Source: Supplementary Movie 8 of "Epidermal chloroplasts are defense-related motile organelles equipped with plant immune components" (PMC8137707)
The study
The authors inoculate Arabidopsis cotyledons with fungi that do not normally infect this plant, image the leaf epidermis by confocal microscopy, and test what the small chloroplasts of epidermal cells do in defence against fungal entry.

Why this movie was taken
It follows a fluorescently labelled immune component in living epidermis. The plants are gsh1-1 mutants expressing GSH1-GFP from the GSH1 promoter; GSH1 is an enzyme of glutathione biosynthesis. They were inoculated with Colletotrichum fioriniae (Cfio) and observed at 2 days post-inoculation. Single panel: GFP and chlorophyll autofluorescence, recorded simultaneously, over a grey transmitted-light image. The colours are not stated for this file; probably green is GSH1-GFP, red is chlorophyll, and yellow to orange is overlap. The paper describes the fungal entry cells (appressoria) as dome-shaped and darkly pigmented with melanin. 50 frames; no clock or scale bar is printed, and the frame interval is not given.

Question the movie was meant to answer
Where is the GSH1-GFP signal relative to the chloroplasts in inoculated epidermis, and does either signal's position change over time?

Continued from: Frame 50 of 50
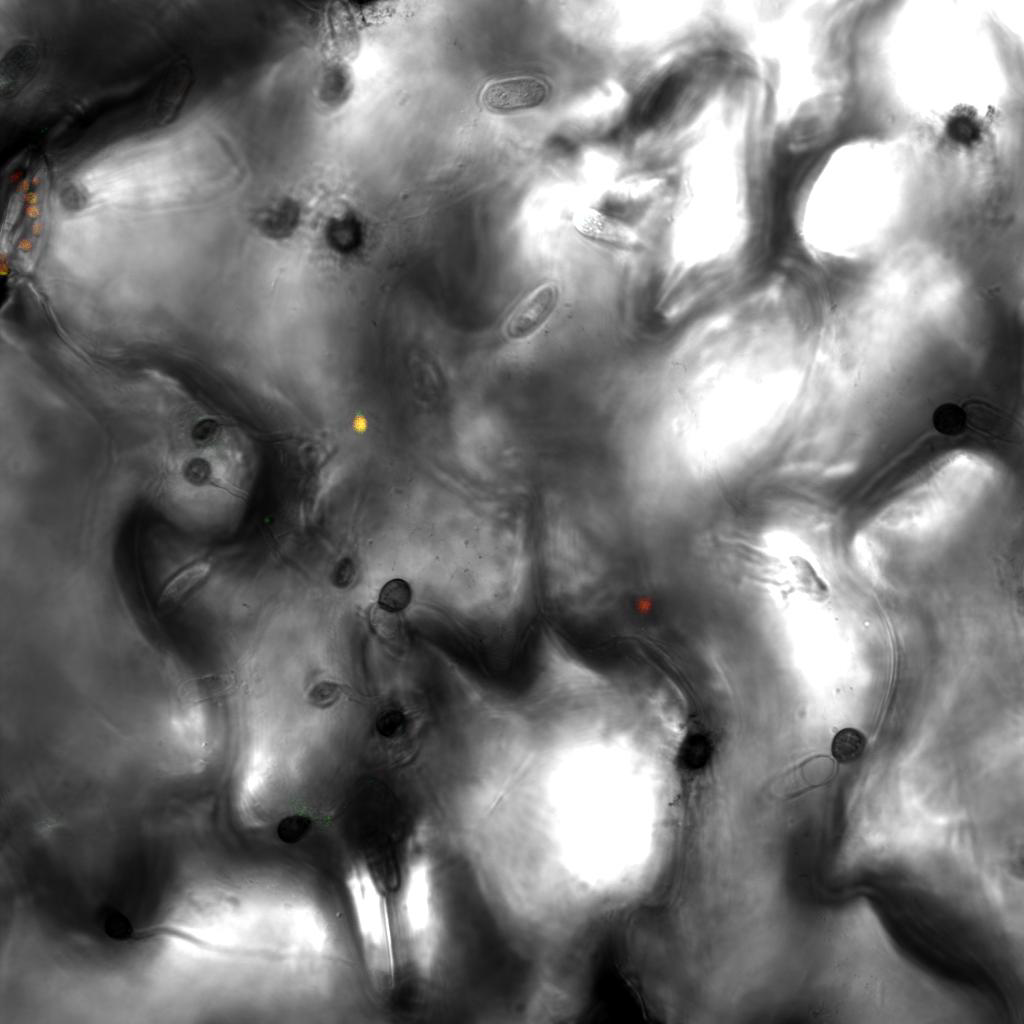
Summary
In this inoculated epidermis, pavement-cell chloroplasts carry GSH1, which makes the glutathione precursor γ-glutamylcysteine, near a surface bearing Cfio spores and melanised appressoria. No clock is given, so times are frame numbers. At frame 1, GSH1-GFP and chlorophyll coincide in two isolated epidermal chloroplasts and, more weakly, in guard-cell plastids. One pavement-cell chloroplast moves to and fro, turning near frames 12, 26–27 and 31, then almost stops after frame 37. It dims in both signals near frames 10–15 and 27–29, probably by leaving focus, and recovers at least partly each time. The other, at a cell margin, extends a GFP-bearing, chlorophyll-free tip from about frame 16. This is a slender tail, longest at frames 25–26 and gone by frame 36, consistent with a stromule extending and retracting. From frame 47 this chloroplast shifts abruptly and loses nearly all GFP while keeping dimmer chlorophyll. Unlabelled granules can run much faster, so the cytoplasm is active, probably through actomyosin. Spores and appressoria stay unchanged, and penetration is never resolved.

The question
The movie answers partly. On location the evidence is good: GSH1-GFP sits in chloroplasts, overlapping chlorophyll, and extends beyond it only in stroma-like edges and the tail (clearest in frames 16–35). No GFP spreads into the cytoplasm. On position, both signals move together as chloroplasts creep, reverse or jump. GFP in stationary guard-cell plastids falls by about a quarter over the movie at constant chlorophyll, so slow shifts toward chlorophyll are probably bleaching. The sudden loss at frames 47–50 is different and most likely axial movement. Neither chloroplast reaches an appressorium; the marginal one ends farther from its neighbour. With two organelles, one optical plane and no water-treated time-lapse, fungus-induced movement cannot be tested within this movie.

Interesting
First, where these chloroplasts lie may be the response itself. In uninoculated Arabidopsis they keep to the bottom and side walls, and Cfio brings them, with GSH1, to the surface, mostly scattered rather than gathered at entry sites (PMC8999904). Companion z-stacks agree: with water, GFP bodies near the surface belong only to a stoma; with Cfio, several lie at the surface of pavement cells. I am fairly confident, although each stack is a single sample and the rise itself is not filmed here. Volumetric time-lapse of water- and fungus-treated leaves from before appressoria mature would test it.

Second, GSH1-GFP enters a transient stromule. The companion Cfio stack shows similar GFP tails, and GSH1 has been reported in stromules (PMC8999904). The body moved toward the tip as the tail formed, as in stromule-directed movement in Nicotiana (PMC5815851). I am confident of the stromule, but not of its function; tracking many stromules with microtubule and actin markers would test whether they steer chloroplasts.

Third, the marginal chloroplast loses GFP far more than chlorophyll at the end. Axial movement is likeliest, because both signals rebound together at frame 49 and the other chloroplast's similar loss reversed. GFP quenching is possible but weakly supported; z-stacks over time would decide. The weaker GFP of the guard-cell plastids at the field edge probably reflects depth too: in the companion stacks guard-cell plastids have as much GFP relative to chlorophyll as pavement-cell chloroplasts, or more.

